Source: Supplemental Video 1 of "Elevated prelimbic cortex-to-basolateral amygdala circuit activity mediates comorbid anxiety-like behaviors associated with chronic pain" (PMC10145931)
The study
The authors use a mouse model of chronic neuropathic pain, spared nerve injury (SNI), and ask how neurons of the prelimbic cortex (PrL) that project to different brain regions relate to pain sensitivity and anxiety-like behaviour.

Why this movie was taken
It shows a sham-operated mouse, the control for SNI, imaged repeatedly. A retrograde AAV carrying the calcium indicator GCaMP6s (brighter when calcium rises; shown in greyscale) was injected into the basolateral amygdala (BLA), so the labelled PrL cells are those projecting there (PrL-BLA neurons). Spontaneous activity was recorded by in vivo two-photon imaging through a right-angle microprism in the head-fixed, awake mouse. Three panels play side by side: before surgery (BL, left), 1 week (1W, middle) and 2 weeks (2W, right) after sham surgery. They are separate sessions sharing one printed clock, 00:00 to 04:58, which fits minutes:seconds at about one frame per second. No scale bar is visible.

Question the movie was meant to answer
What is the spontaneous calcium activity of PrL-BLA neurons in a sham-operated mouse, and how does it compare between the three sessions?

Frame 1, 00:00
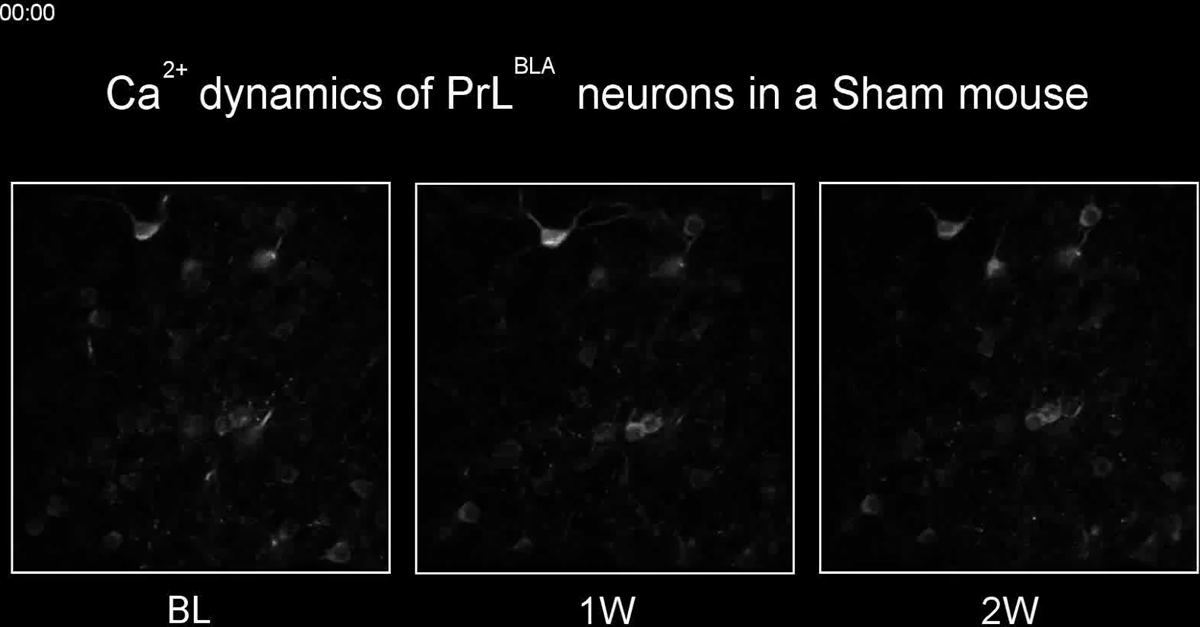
The cells here are prelimbic neurons that send axons to the basolateral amygdala, a route by which prefrontal cortex can influence how threat and pain are evaluated. Most are probably excitatory pyramidal cells. The retrograde virus entered their axon terminals in the amygdala, so GCaMP6s fills only this scattered subset, and unlabelled neurons, interneurons and glia around them stay dark. When such a neuron fires, voltage-gated channels admit calcium and GCaMP6s brightens; in other work this sensor takes a second or more to decay, so bursts register better than single spikes. Sham surgery leaves the nerve uninjured, so the three sessions test how far spontaneous activity drifts without neuropathic injury.

At this moment most somata are barely above background. Several appear as rings because the sensor is largely kept out of the nucleus, a pattern usually taken as a sign of healthy expression. An upper-edge neuron, a long-dendrite neuron to its right with a thick ascending process, and a central cluster of two touching somata recur in all three sessions, so apparently the same cells are being followed. At 1 week the upper-edge neuron is lit out into its dendrites and the left cluster soma outshines its partner, but one frame cannot separate firing from resting calcium, sensor level or a slightly different focal plane, which may also explain the ring-shaped soma that is much fainter at baseline.

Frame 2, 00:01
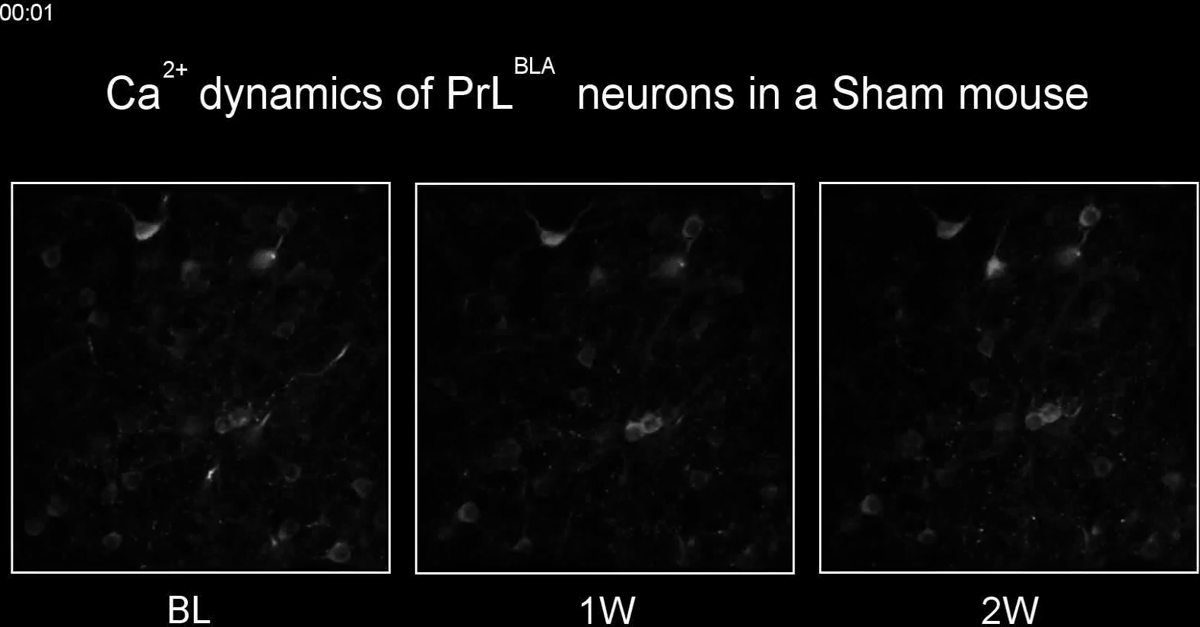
Individual PrL-BLA neurons are changing calcium independently here, rather than the population firing together. At 1 week, the upper-edge neuron dims to about half in its soma while its finer branches almost disappear, as expected if a burst had just ended and pumps and exchangers were clearing calcium. Thin dendrites usually clear it faster because of their high surface-to-volume ratio. The left cluster soma starts to dim too. The brightness of both in the first frame was therefore probably at least partly a passing transient, not a stable difference between sessions.

At baseline, a thin process, probably a dendrite, lights up along its length with no soma obviously attached. Back-propagating spikes or a local dendritic calcium event could do this, but its cell body may lie outside the plane. A faint ring-shaped soma also emerges. Slight axial brain movement in the awake mouse could contribute to any of these changes. At 2 weeks, the soma beside the long-dendrite neuron brightens a little further while the upper-edge soma dims by about a quarter, so those cells are active too, but one second says little about differences between sessions.

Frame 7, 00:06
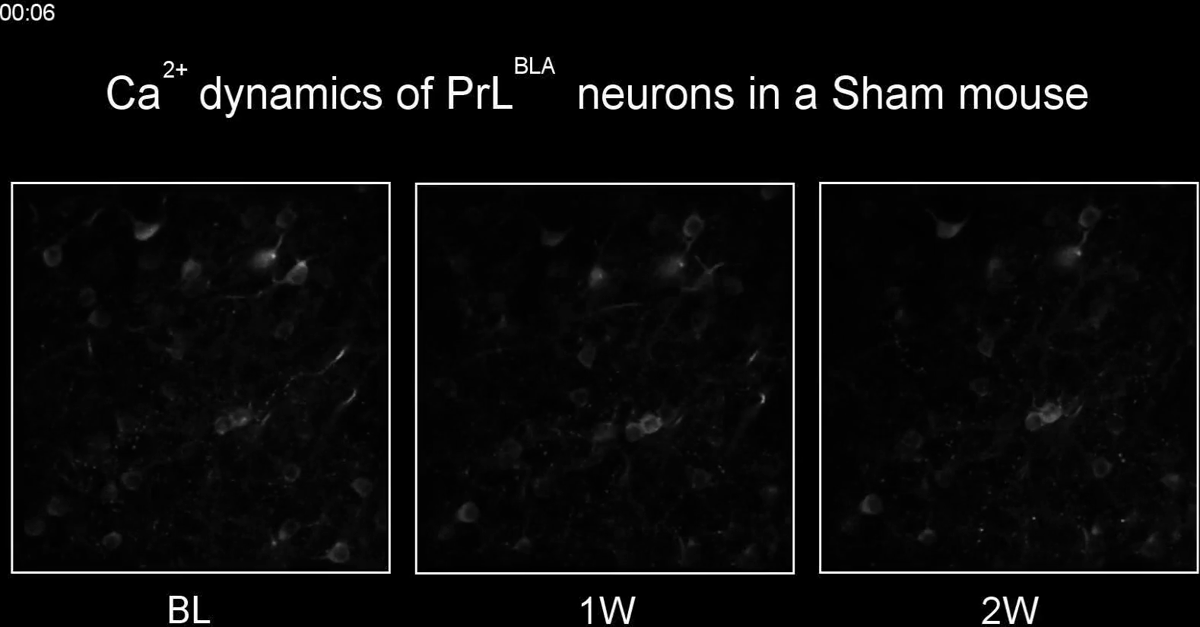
Separate PrL-BLA neurons take turns producing brief calcium transients, consistent with sparse, asynchronous firing. At baseline, a soma near the top of the field emerges from background at 00:05, and by 00:06 it is bright along with a long neurite. This joint signal suggests a burst whose spikes also invaded the dendrite. Processes at the matching place light up at 1 week, probably from the same neuron; the shared clock time is coincidence, since the sessions are separate.

At 2 weeks, the soma beside the long-dendrite neuron falls from bright to near background within about two seconds, as expected when calcium is cleared after a burst, and a left-hand soma flashes for about a second at 00:02. At 1 week, the left cluster soma is back at its usual level by 00:03, so its opening brightness was a transient. A short oblique process below the central cluster flashes twice at baseline and once at 1 week, so the same structure can be active in both sessions.

The baseline process I called a dendrite stays visible throughout and looks beaded, so it could be an axon with varicosities. Every session holds active cells, and five seconds cannot establish a trend.

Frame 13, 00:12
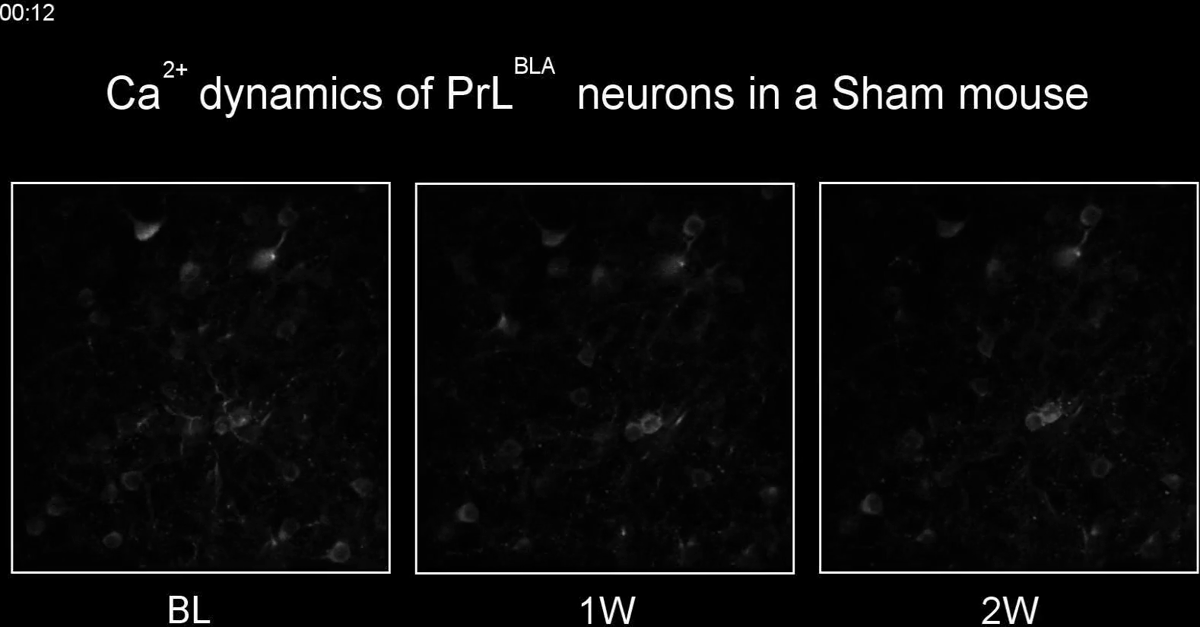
Baseline activity passes from one set of PrL-BLA neurites to another. The burst in the upper soma and its neurite decays within about two seconds. The long beaded process also fades by 00:08, leaving a faint row of dots. Because nearby resting somata keep their brightness, calcium clearance explains this better than a focus shift, though dendrite versus axon remains open.

A soma near the upper edge then builds to a peak at 00:11 and starts to fall. One second later, several branches radiating around the central cluster light up together while the cluster's somata change little. These are probably dendrites of one neuron, invaded by a burst or by a dendritic calcium event, with its soma perhaps outside the plane.

At 1 week, a small soma or process on the left brightens, dips and brightens again, suggesting repeated firing. At 2 weeks, the upper-edge soma dims and the cluster stays steady. Baseline looks livelier here, but the activity comes from a few cells.

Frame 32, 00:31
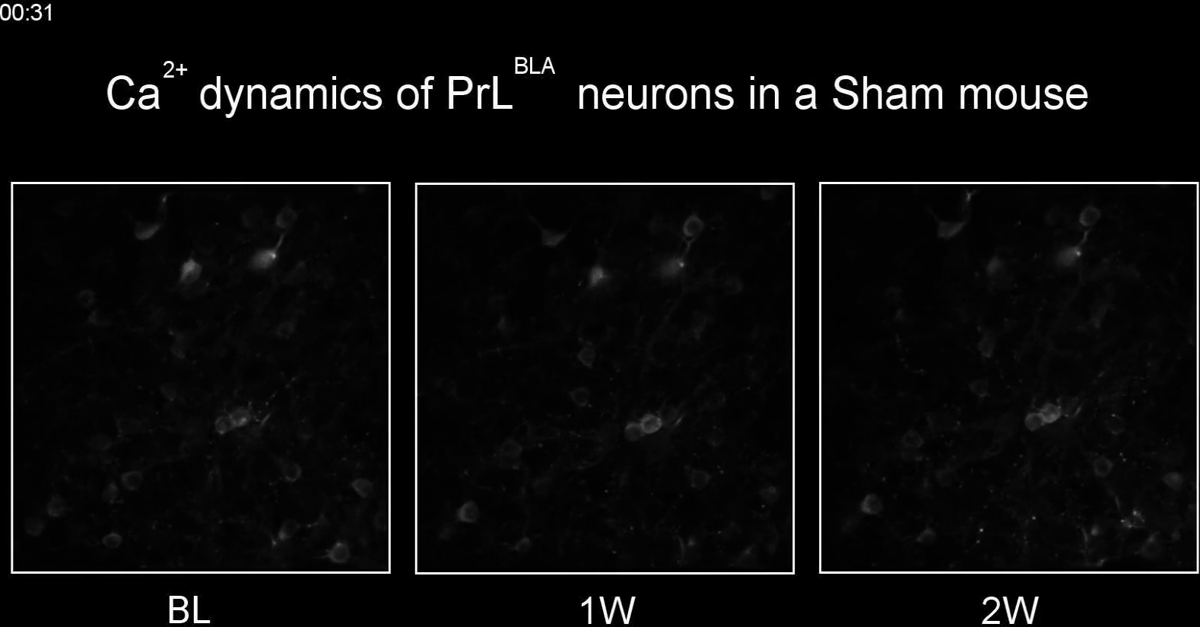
PrL-BLA neurons keep firing sparsely, but their calcium events differ in duration, and some of the same cells take part in more than one session. At 1 week, a lower-right soma flares at 00:15, is back near rest by 00:18 and brightens again at 00:23, so it fires in separate brief bursts. The upper-edge soma brightens with its proximal dendrites at 00:15 but fades over several seconds with a second peak at 00:19, so it probably kept firing. It is also active at baseline. The soma beside the long-dendrite neuron fires a train of short transients at baseline, peaking at 00:22, 00:24, 00:28 and 00:31 and sinking back between most of them; its 1-week counterpart peaks at 00:25 and 00:31, and its 2-week counterpart at 00:13 and 00:20.

Short processes near the 1-week central cluster light up in turn while its somata stay steady, so they may belong to other cells or carry local dendritic calcium signals. At 2 weeks, puncta and short neurites appear at the lower right by 00:31, possibly axonal varicosities or dendrites. Baseline no longer looks clearly livelier than the other sessions.

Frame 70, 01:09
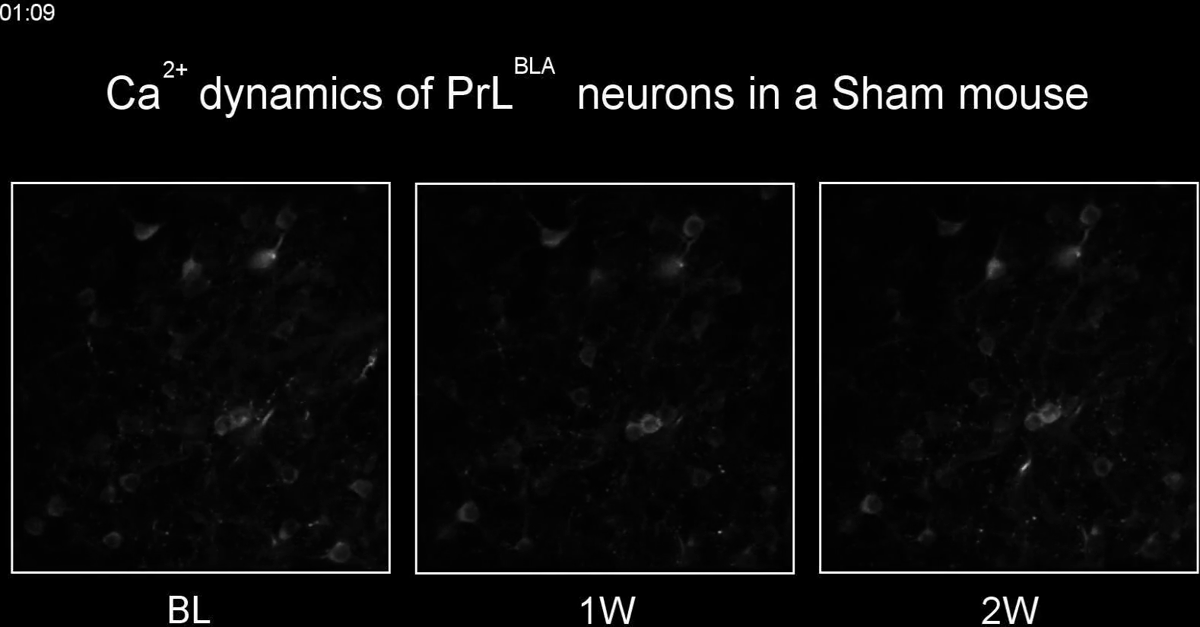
PrL-BLA neurons continue to fire one or a few at a time, and activity recurs in the same structures. At baseline, the soma beside the long-dendrite neuron falls back by 00:37, then the upper-edge soma is bright at 00:44-00:50 and dimmer by 00:56. At 00:44 a thick oblique process beside the central cluster, a blurred glow at its base and branches on the far side light up together, then fade by 00:50, while the cluster's somata stay steady. The layout differs from the branches lit at 00:12, so a second neuron is probably involved, with its soma perhaps just below or above the plane. A beaded neurite at the right edge is active at 00:37 and again at 01:09.

At 1 week, the upper-edge soma and the soma beside the long-dendrite neuron are bright with their dendrites at 00:56 and subside by 01:03, so neighbours sometimes fire together. At 2 weeks, the soma beside the long-dendrite neuron brightens by 00:50 and is bright at 01:09, when the short oblique process below the cluster also flares. This cell has now been active in every session, with no clear ranking between them.

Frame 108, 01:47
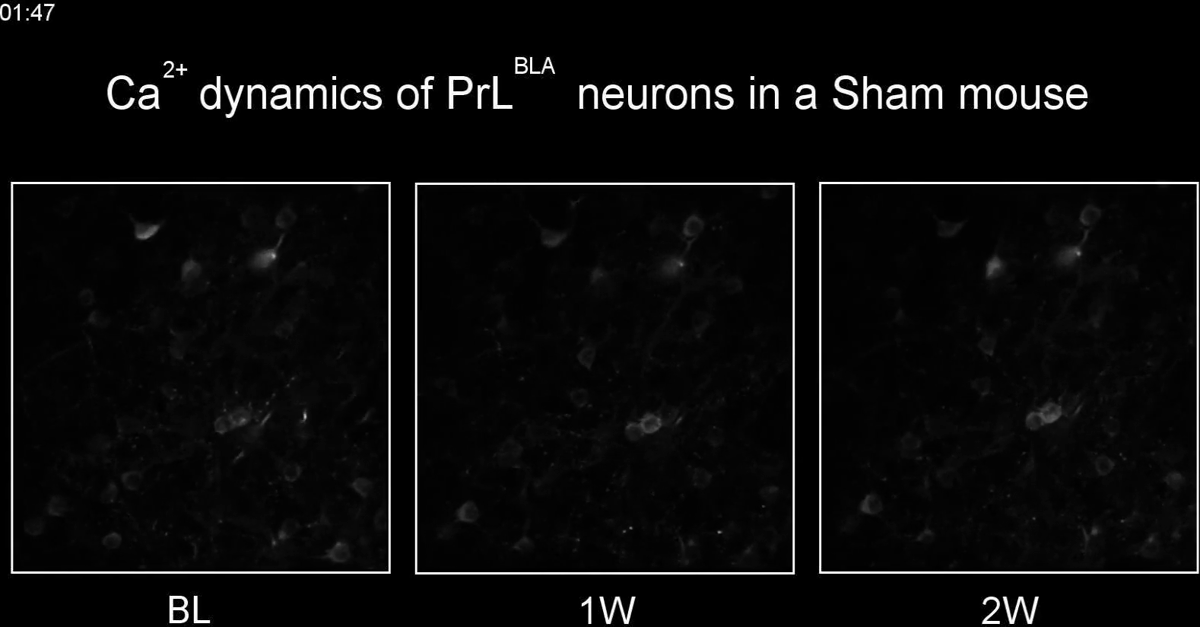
PrL-BLA neurons keep firing in sparse, recurring bursts, and the same few cells account for much of the activity in all three sessions. At baseline, branches left of the central cluster and a process descending below it light up together at 01:15 and are gone by 01:22, repeating the 00:12 layout while the cluster's somata stay steady. This fits one neuron's dendritic tree. At 1 week, matching branches and a descending process light up at 01:30 with a ring-shaped soma just left of the cluster, which is therefore probably their parent.

The baseline soma beside the long-dendrite neuron peaks most strongly at 01:19, again at 01:34 and 01:40, and is at rest by 01:47, when the upper-edge soma is bright instead, so these neighbours need not fire together. The 1-week upper-edge soma brightens by 01:22 and subsides by 01:28; a process touching the cluster flares at 01:41.

At 2 weeks, the soma beside the long-dendrite neuron flickers every few seconds and the oblique process below the cluster flares four times between 01:18 and 01:39. The left cluster soma brightens for a second at 01:44, so the clustered cells can fire too. No obvious loss or gain has followed sham surgery so far.

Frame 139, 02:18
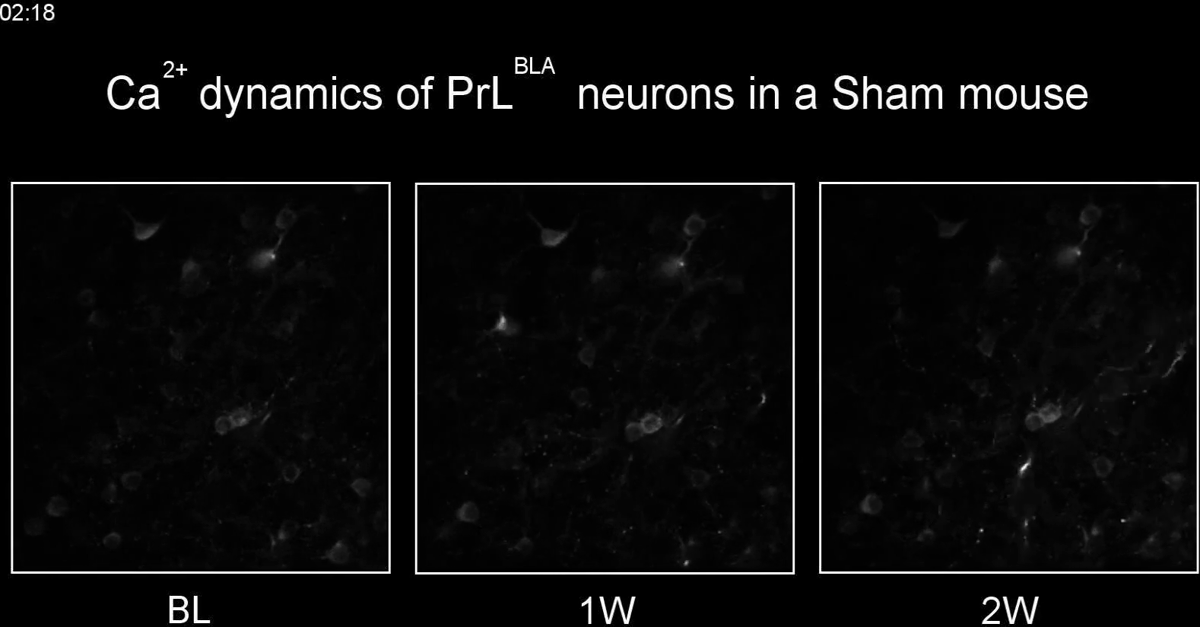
PrL-BLA neurons that had been near background now join in, at baseline during what is probably a brain movement. From about 01:49 the image jolts; by 01:53 the upper-edge soma has sunk below its usual resting level, and it stays there until about 02:05 while steady small puncta also lose contrast. A small axial shift explains that better than silence, and in other awake mice motor behaviour moves the brain by several micrometres (PMC7318612). In the same stretch a left-hand soma flares at 01:51, 01:58 and most strongly at 02:04, falling to rest in between, and a deeper-placed soma nearer the cluster flares at 01:57. A shift alone would not switch them on and off, so they probably fired, perhaps in relation to the movement; behaviour was not recorded here. Between these flares, at 02:03, the branches around the cluster and the descending process light up again.

At 1 week, those branches light up with the ring-shaped soma left of the cluster at 02:13 and have mostly faded by 02:18, when a soma at the left-hand cell's matching position is bright.

At 2 weeks, the soma beside the long-dendrite neuron peaks at 02:00 and 02:13. By 02:18 the oblique process below the cluster and neurites toward the right edge are bright together, from one cell or coincident activity.

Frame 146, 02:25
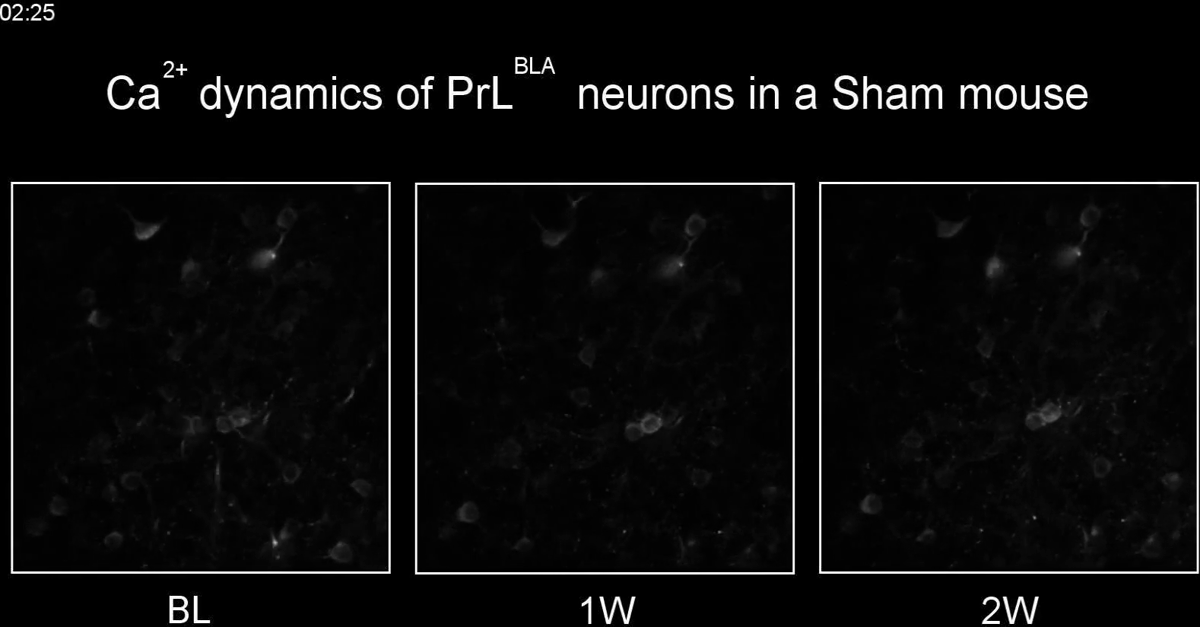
A 1-week PrL-BLA neuron fires what looks like a strong burst, and calcium entry marks out its dendritic tree. At 02:19 the upper-edge soma brightens together with its thick proximal dendrites and long, thin branches on both sides, probably as spikes back-propagate and open voltage-gated calcium channels. By 02:20 the fine branches have largely faded while the soma remains as bright; by 02:22 the soma too is much dimmer. In other cortical pyramidal cells GCaMP6s signals are also slower in the soma than in dendrites (PMC6974354). The right soma of the cluster brightens for that same second, from shared input or coincidence, while most other somata stay steady, which argues against a focus shift. The left-hand soma's transient, which peaked at 02:18, ends meanwhile.

At 2 weeks, the oblique process below the cluster and right-edge neurites fade by 02:20. Longer descending processes light up alone at 02:21, and the right-edge neurite flares again at 02:23 without the oblique process, so their shared brightness at 02:18 was probably coincidence between cells. The soma beside the long-dendrite neuron brightens at 02:22.

At baseline, the ring-shaped soma left of the cluster and its descending process brighten at 02:25, the cluster's own somata staying steady.

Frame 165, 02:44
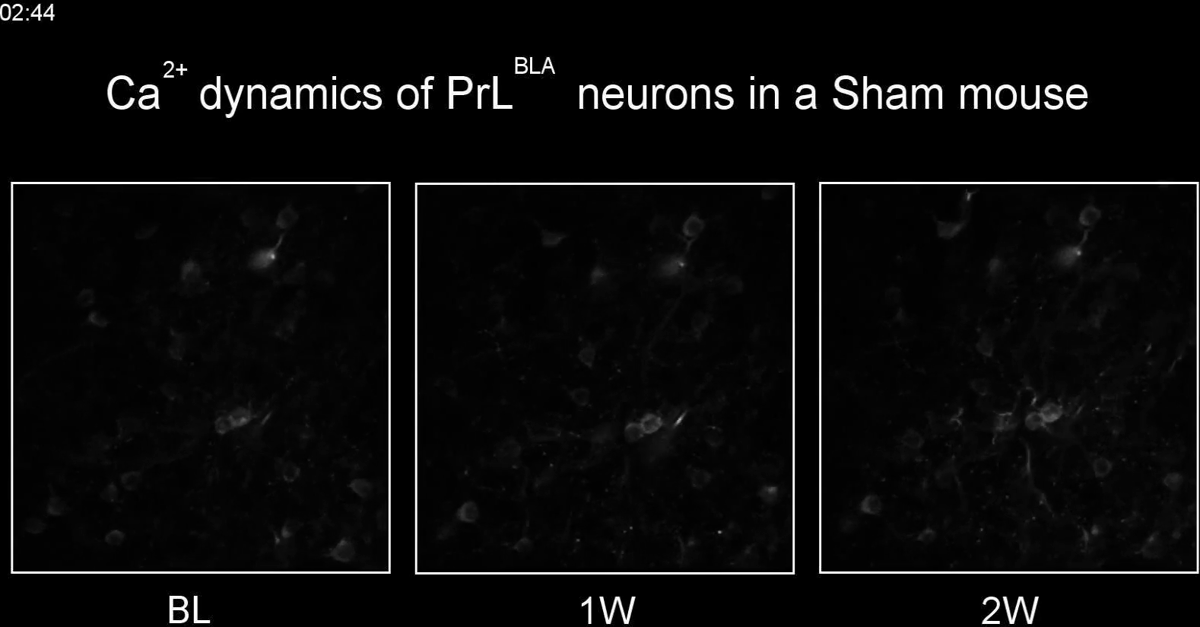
At 2 weeks, two PrL-BLA neurons probably burst in turn, each revealed by calcium entering its dendrites. At 02:27 the long-dendrite neuron brightens to well over twice its resting level in its soma, with its thick ascending dendrite, a lateral branch and a thin process running toward the cluster. The thin branches have largely faded by 02:31, while the soma takes until about 02:35 to near rest. The soma beside it is dim at 02:28, bright at 02:30-02:31, dim at 02:34 and brighter again at 02:38, so the two need not fire together.

By 02:44 the ring-shaped soma just left of the cluster lights up with branches around it and a descending process. The same arrangement was active at baseline at 02:25, so this is probably the same neuron in both sessions.

At baseline, the left-hand soma flares at 02:27 and 02:32 and a soma nearer the cluster at 02:35, as the brain moves again: the upper-edge soma sinks below its usual resting level by 02:34 and stays there. As before, these two cells are most active when the tissue is displaced. At 1 week, a process beside the cluster flares at 02:44. Activity persists in every session.

